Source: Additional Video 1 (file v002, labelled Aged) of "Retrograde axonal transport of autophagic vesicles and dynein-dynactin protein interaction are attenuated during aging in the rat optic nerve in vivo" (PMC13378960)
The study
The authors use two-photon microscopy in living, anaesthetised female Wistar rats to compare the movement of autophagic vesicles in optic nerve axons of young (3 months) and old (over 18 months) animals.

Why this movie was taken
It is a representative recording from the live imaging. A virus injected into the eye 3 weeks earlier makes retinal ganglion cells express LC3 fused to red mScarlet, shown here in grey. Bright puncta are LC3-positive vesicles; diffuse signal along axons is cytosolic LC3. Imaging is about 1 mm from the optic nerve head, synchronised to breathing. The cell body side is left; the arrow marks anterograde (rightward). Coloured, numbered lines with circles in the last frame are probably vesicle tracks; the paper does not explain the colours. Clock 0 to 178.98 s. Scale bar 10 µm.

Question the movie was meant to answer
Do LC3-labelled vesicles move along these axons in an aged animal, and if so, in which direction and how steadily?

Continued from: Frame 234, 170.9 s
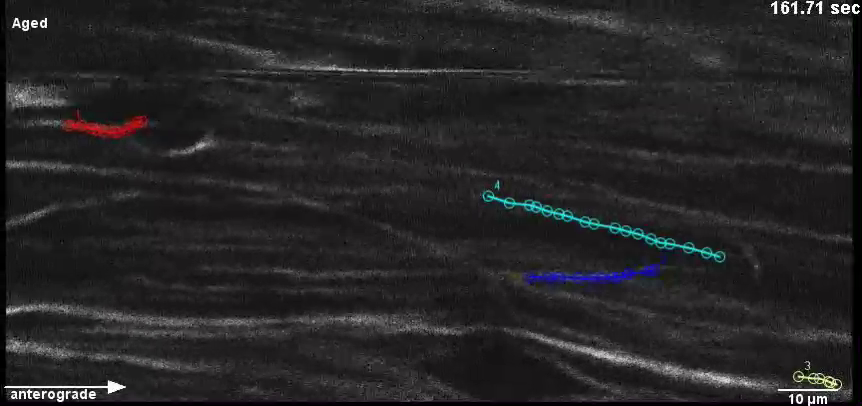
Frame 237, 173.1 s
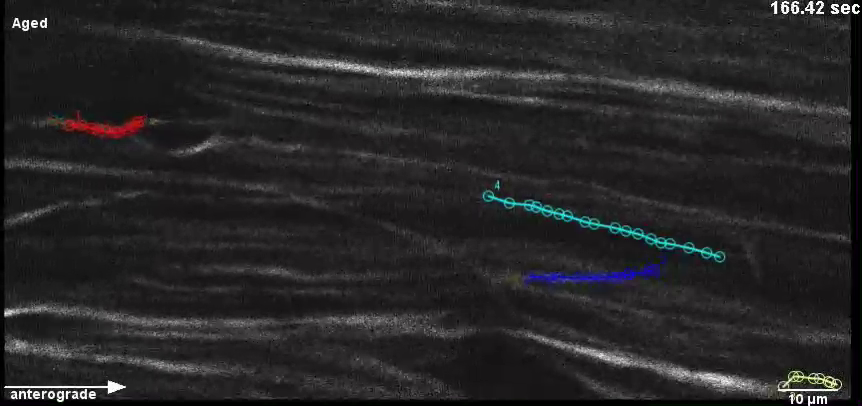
In this aged nerve, the fourth traced LC3-positive vesicle pauses briefly and then moves on toward its cell body. Its track gains nothing by 163.28 s, under 1 µm by 164.85 s, then about 2 µm by 166.42 s, roughly 1.5 µm/s for that single step. Alternating stops and runs fit dynein working against opposing kinesin or brief obstacles, though neither motor is labelled.

The last step is less secure: it turns down from the earlier path and lands on or beside the bright lower axon. A vesicle following one microtubule bundle would not normally turn so sharply, so a small nerve shift or an imprecise mark may have inflated the jump.

The other three tracks gain nothing. The upper axon is back at full width by 163.28 s, while the hook dims again, as expected from focus.

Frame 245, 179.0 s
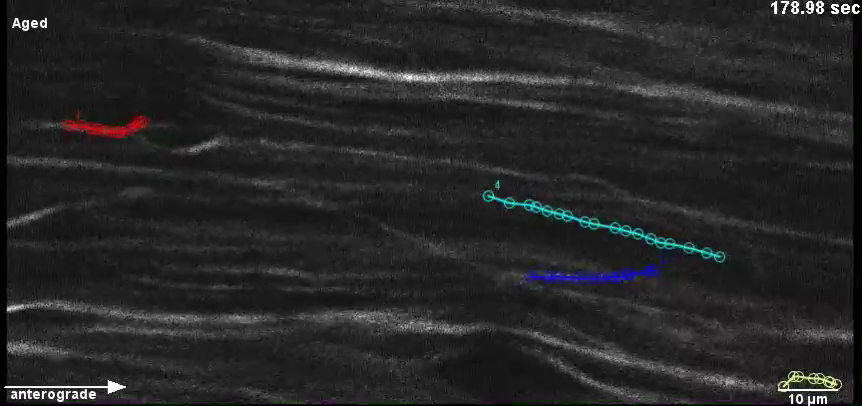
None of the four traced LC3-positive vesicles makes further net progress in this aged nerve from 166.42 to 178.98 s, when steady travel at 0.5 µm/s would add about 6 µm. They may have paused, left the focal plane or no longer been marked. The rising axon breaks up and its patch brightens in place, while a second fibre sharpens beside the dark area; both fit another depth shift, not cargo flow.

Across the recording, three tracks run toward the soma, spanning about 13, 38 and 9 µm, and one runs about 21 µm toward the brain. Transport therefore persists in some aged axons, mostly retrograde but interrupted, probably through dynein with kinesin driving the outward run. In young rat optic nerve about 85% of moving LC3 vesicles go toward the soma (PMC11134632), and three of four agrees with that bias without testing it. Marks on the first track crowd together because the vesicle moved only about 1 µm between frames, so crowding there is no sign of shuttling. Four hand-placed tracks cannot show an effect of ageing without the young nerve.

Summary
Retinal ganglion cell axons carry LC3-positive vesicles between the eye and the brain. From other neurons, dynein probably pulls them toward the soma and kinesin outward. Diffuse cytosolic mScarlet-LC3 dominates here, but faint moving spots can be followed even before the authors' MTrackJ tracks are added, and they agree with much of what the tracks show. The first vesicle moved somaward for about 13 µm from 5 to 22 s, at 0.5 and then about 1 µm/s, after which its track ended. The second ran somaward from about 107 to 146 s, spanning 38 µm at nearly 1 µm/s with possible pauses. The third, nearby, moved about 21 µm toward the brain from 116 to 148 s, nearly stalling at 135-143 s. The fourth moved about 9 µm somaward between 148 and 166 s, haltingly. No track gained ground afterward. Main axons kept their courses throughout, while the nerve repeatedly shifted in depth, making fibres fade and return. The upper axon's brief collapse at 161.71 s was a jolt, not damage.

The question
The movie answers this partly. LC3-labelled vesicles do move in these aged axons: three of four tracks run toward the soma and one toward the brain. In young rat optic nerve about 85% of moving vesicles go toward the soma, at 0.46 µm/s on average (PMC11134632). Progress is uneven, with runs separated by stalls. The best evidence is between clock 122.46 s (152.6 s in the movie) and 144 s, when the second and third tracks lengthen in opposite directions, which sliding of the nerve cannot explain. The unmarked frames support the first vesicle, most of the third's path, and the second after about 130 s; the second's start and the fourth rest mainly on the authors' hand-placed marks. A stationary track may mean pausing, defocus or ended tracking. Four chosen vesicles from one animal show no ageing effect, and a companion young recording also shows traced movement in both directions.

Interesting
1. The first vesicle doubles its pace after passing the bend beside the dark, unlabelled area. A kink or local crowding could slow dynein there. Confidence is low, because the focus also changed at that moment. Labelling microtubules and glia, and imaging several depths quickly, would show whether vesicles repeatedly slow at such sites.

2. One vesicle travels about 21 µm brainward while another nearby runs somaward. It could be an immature autophagosome, or LC3 on another compartment, with kinesin engaged. I am fairly confident of the direction, but unsure of its identity. Co-imaging LC3 with LAMP1 or a pH sensor, then perturbing kinesin or dynein, would test this.

3. A hairpin profile and a brain-side hook return at the same sites whenever the depth does. They could be sharply bent or remodelled axons, or fibres crossing obliquely. I am fairly sure they are fixed structures, but not that they are abnormal. Three-dimensional stacks or electron microscopy of the same region, compared between young and aged nerves, would decide.

